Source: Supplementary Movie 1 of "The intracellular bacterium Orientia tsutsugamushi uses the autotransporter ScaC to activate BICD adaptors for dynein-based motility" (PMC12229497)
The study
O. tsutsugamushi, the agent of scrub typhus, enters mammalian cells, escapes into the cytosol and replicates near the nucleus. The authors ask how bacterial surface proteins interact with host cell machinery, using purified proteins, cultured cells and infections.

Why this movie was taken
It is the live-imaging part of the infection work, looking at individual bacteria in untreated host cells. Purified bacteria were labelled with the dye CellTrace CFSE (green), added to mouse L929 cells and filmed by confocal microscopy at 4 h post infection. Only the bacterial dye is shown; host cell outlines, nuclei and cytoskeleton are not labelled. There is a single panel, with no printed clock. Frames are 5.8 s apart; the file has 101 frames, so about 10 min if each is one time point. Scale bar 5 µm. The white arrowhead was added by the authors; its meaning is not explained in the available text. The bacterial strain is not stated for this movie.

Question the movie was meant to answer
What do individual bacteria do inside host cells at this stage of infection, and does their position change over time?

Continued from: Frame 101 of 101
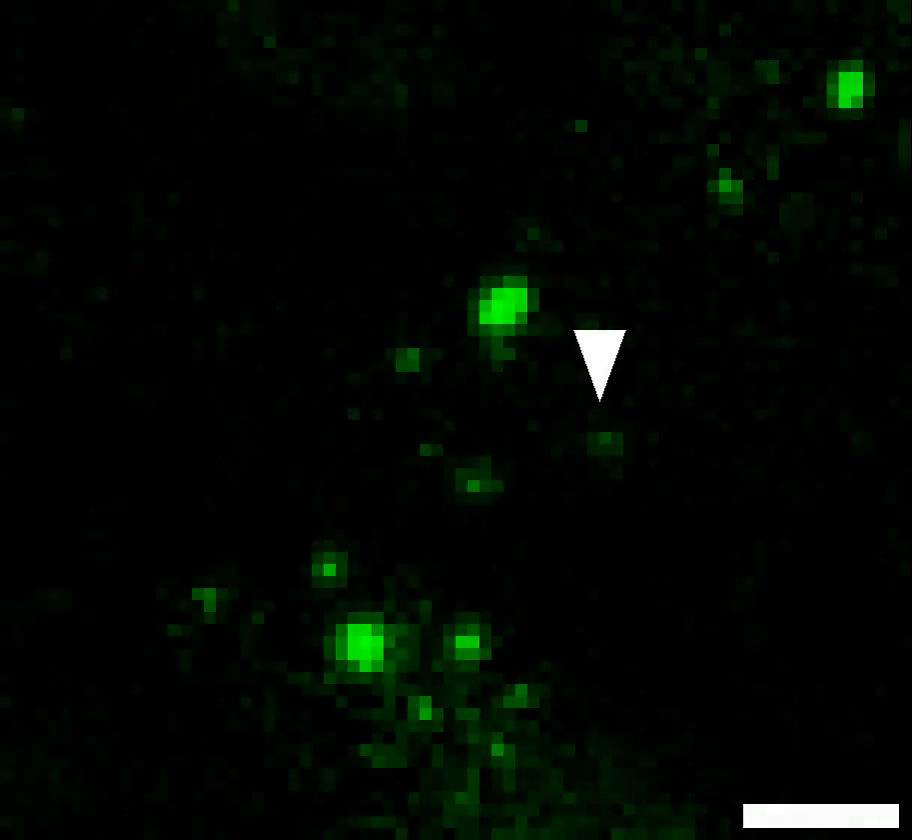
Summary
*Orientia* must cross a crowded host cytoplasm where a micrometre-sized body diffuses poorly; other work implicates microtubules and dynein rather than actin tails (reviewed in PMC10493369). Here, about a dozen CFSE-labelled bodies mostly linger. For the first 4 min, the arrowheaded bacterium wanders, steps and reverses within a micrometre or two, with one swing of about 1 µm out and back (frames 19–24). From about 3.9 to 4.9 min (frames 41–52) it makes a persistent run of nearly 9 µm, mostly at 0.1–0.2 µm/s, passing two nearly stationary bodies on the way. It then parks for about 3 min, with a small recoil and one small step, and advances again from about 8.2 min (frames 86–91) before slowing and dimming. If its identity holds, it ends about 12 µm from its start. The outermost bacteria barely move, so whole-cell drift cannot explain this. Repeated motor pulls, interrupted by stalling or tethering, fit best. The speed is below dynein's unloaded 0.5–1 µm/s, but micrometre-sized cargo in other cells averages only 20–60 nm/s because of drag (PMC13507173), so it is no argument against motors; 5.8 s sampling could also hide faster bursts.

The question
Partly answered. Positions do change over time: most bacteria stay confined, jitter or move a micrometre or so out and back, while one body makes intermittent directed runs (frames 41–52 and 86–91) separated by a long pause. Frames 31, 46, 65 and 101 show the displacement clearly. The mechanism and destination are not shown. Microtubules, motors, nuclei and cell borders are unlabelled, so the cytosolic location of each bacterium is also assumed. The run first nears the cluster's brightest member (from about 9 to under 6 µm) and later leaves it, so the cluster is unlikely to be its goal. Identity across the encounter at frames 46–50 is likely but not proven, and there is no motor-inhibited comparison here.

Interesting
First, the bacterium resumes travel after a 3 min pause, broadly onward but turned by about 25° from its last leg and about 40° from the first run as a whole. It may keep its motors while stalled and continue on the same curved track or a neighbouring one. I am moderately confident of the pattern, not of the cause. Faster imaging with labelled microtubules, with and without nocodazole or a dynein inhibitor, would test it.

Second, the runner appears to pass two other bodies around frames 46–51 without taking them along. The body that emerges is as compact and bright as the one that arrived, while a broad, dim body and a small faint one remain close to their earlier places; a swap of roles is therefore less likely. Neighbouring bacteria thus probably differ in motor engagement. Confidence is moderate. Two-colour bacteria and volumetric imaging would settle identity.

Third, the cluster loosens. The gap between its brightest member and the small body beside it grows from about 1.4 to 2.7 µm, mainly because the brightest member creeps about 1.5 µm over the movie, too slowly to stand out in any one interval. Another bright member shifts about 2 µm, and between frames 71 and 78 a small member probably moves about 2 µm outward. Gathering at this site may be reversible, or the local cytoplasm may be deforming. Confidence is moderate for the separation, low for the cause. Nuclear, centrosome and membrane markers would help.

